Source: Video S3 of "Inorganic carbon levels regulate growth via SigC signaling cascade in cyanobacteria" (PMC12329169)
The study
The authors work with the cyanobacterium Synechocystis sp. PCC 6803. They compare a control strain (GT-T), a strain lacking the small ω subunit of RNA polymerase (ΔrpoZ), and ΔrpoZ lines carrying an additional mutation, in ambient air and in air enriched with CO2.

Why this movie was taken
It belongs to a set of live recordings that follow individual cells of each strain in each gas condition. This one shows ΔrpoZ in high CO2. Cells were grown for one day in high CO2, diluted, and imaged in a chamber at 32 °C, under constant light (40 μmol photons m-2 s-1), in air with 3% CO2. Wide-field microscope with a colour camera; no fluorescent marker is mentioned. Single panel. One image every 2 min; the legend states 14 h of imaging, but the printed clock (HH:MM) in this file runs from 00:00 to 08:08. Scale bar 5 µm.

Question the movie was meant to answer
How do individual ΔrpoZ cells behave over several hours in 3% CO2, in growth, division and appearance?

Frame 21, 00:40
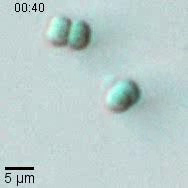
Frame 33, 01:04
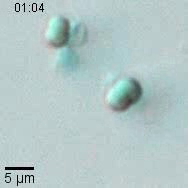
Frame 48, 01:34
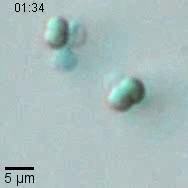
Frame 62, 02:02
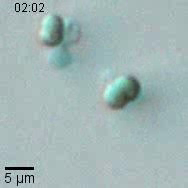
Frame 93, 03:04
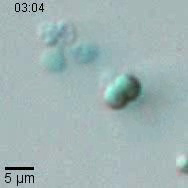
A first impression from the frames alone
Both sisters empty near the old division plane, and the second ejects its contents past its sister's empty wall. Seen: the first body hangs by a taper from the junction. The second mass appears within one 2 min interval on the far side of the first daughter's ghost, not beside its own wall, and its tail points back toward the ghosts. Inference: both breaches may lie at the septal edge, where hydrolases cut wall to part the daughters. The second cell may even have discharged along, under or through the cavity of its already empty sister, which would mean that the shared septum itself gave way. The rupture and the path are not resolved.

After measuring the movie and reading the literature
Two sister cells burst toward the same side
In one pair of joined cyanobacterial sister cells, both burst, 92 minutes apart, and spilled to the same side; one spill (1 of 2) stayed attached at the seam between them, but no tear is visible and the path of the second spill is unknown.

What cannot be tested comes first. No tear is resolved, the frames are 2 min apart, and there is one pair. Where the walls broke, and whether the shared septum failed, is therefore unseen in both bursts.

What is seen: two sister cells of the ω-less strain lie side by side in 3% CO2. The right one empties between frames 30 and 31, the left one between frames 76 and 77. Each leaves a faint envelope and a blue body outside, and in 2 of 2 bursts the material lies on the same side of the pair. The events are real: the bodies persist to the end, though codec blocks distort the first frames after each burst.

For the first cell (1 of 2) the evidence for a seam-side tear is fair. Its body hangs for an hour and a half from a narrow neck at the lower end of the seam, and lies 75° below horizontal, roughly along that seam.

For the second cell it is weak. A body appears under the first sister's ghost, 3.9 µm from the seam, with a fainter tail toward it but a gap between. At that moment the older body's pattern shifts about 1.2 µm, and the first ghost's rim moves 0.5-0.9 µm toward its sister while staying recognisable. I infer that outflow on this side pushed the old body aside. A jet through the ghost's cavity should not leave this, so septum failure is unlikely, though not excluded; the ghost's inner pattern did change, in a window contaminated by loss of the bright neighbour.

Several measurements do not help the first reader's account. Template matching cannot say which body is new (0.979 against 0.982). The right body, taken as new, resembles the old one more in area and density, and measured texture does not separate the two. Only the neck and the smaller shift favour left as old.

The ampicillin movie has one burst, with a faint patch near the contact with its neighbour: compatible, too blurred to count. Sampled frames of four control movies show no lysis.

The paper already reports this lysis, shows the same pair in Fig. 5b and blames weak peptidoglycan. Rupture at a weakened division site is known in E. coli lacking PBP1b and S. aureus clpX mutants. What is left as new is a possible seam-side breach in a cyanobacterium, from one burst. Hydrolase action is conjecture. Mapping tears in many ghosts would settle it.

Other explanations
1. Breach elsewhere on the lower or underside wall, outflow being steered by neighbour, substrate or a common flow. For: 2-D view, gap, both masses on one side. Against: the lasting neck of mass 1. About 0.45 for the second cell, 0.25 for the first.

2. Discharge through a perforated septum and the empty sister's cavity. For: the second body lies under the ghost; the ghost-plus-remnant pattern changes (correlation 0.66, falling to 0.50), though that window is contaminated by loss of the bright neighbour. Against: the rim is still recognisable (0.85-0.90), the ghost moved toward the second cell, and no streak is seen across it. About 0.06.

3. Identity swap: the second cell ejected the left body and shoved the old one right, about 3 µm. For: the right body matches mass 1 in area and OD, and template matching tied. Against: the left body keeps a neck to the junction and needs only a 1.2 µm shift. About 0.2. If true, the new body would be the one with the neck, so this would still favour a junction exit.

4. Breach at the second cell's own next midcell. A slight waist is seen by eye in late frames; automatic measurement failed. About 0.12.

5. Codec or focus artefact: excluded for the events, because the bodies persist to frame 245; not excluded for fine shape just after each burst.

Figures overlap because sites can coincide.

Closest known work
Nearest opened: PMC13423804 (passages): E. coli lacking PBP1b has a weakened division septum and lyses from septal failures under osmotic shock, with lysis sites counted. Same: rupture at a weakened division site. Differs: organism, osmotic shocks, counted sites.

PMC6760813 (opened, passages): S. aureus clpX ghosts are ripped at the tips of incomplete septa. Same: division-site rupture in a mutant. Differs: Gram-positive, electron microscopy, hydrolase shown.

PMC12329169 (source, opened): same movie and pair, lysis from weak peptidoglycan; no breach site.

PMC8372035 (opened, passages): bulging and lysis of E. coli under beta-lactams.

PMC12755775 (abstract only): S. aureus Sle1, premature septum splitting and lysis.

Left as new: a possible junction-side breach in a cyanobacterium, resting on 1 of 2 bursts in one pair. Searches 19, 24-28, 32 and 33 found no cyanobacterial breach map, but cover only titles and abstracts of open papers.

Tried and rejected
Wide-threshold segmentation merged the two bodies; replaced by a tighter threshold with watershed. Template matching to tell old from new mass tied. Texture measurement did not separate the bodies, so the by-eye smooth/granular difference is no longer used as evidence. Colour ratios changed in both bodies together, so background is probably involved. Automatic cell length failed because sisters and ghost merged. S9 segmentation did not separate remnant from ejecta; only the map was used.

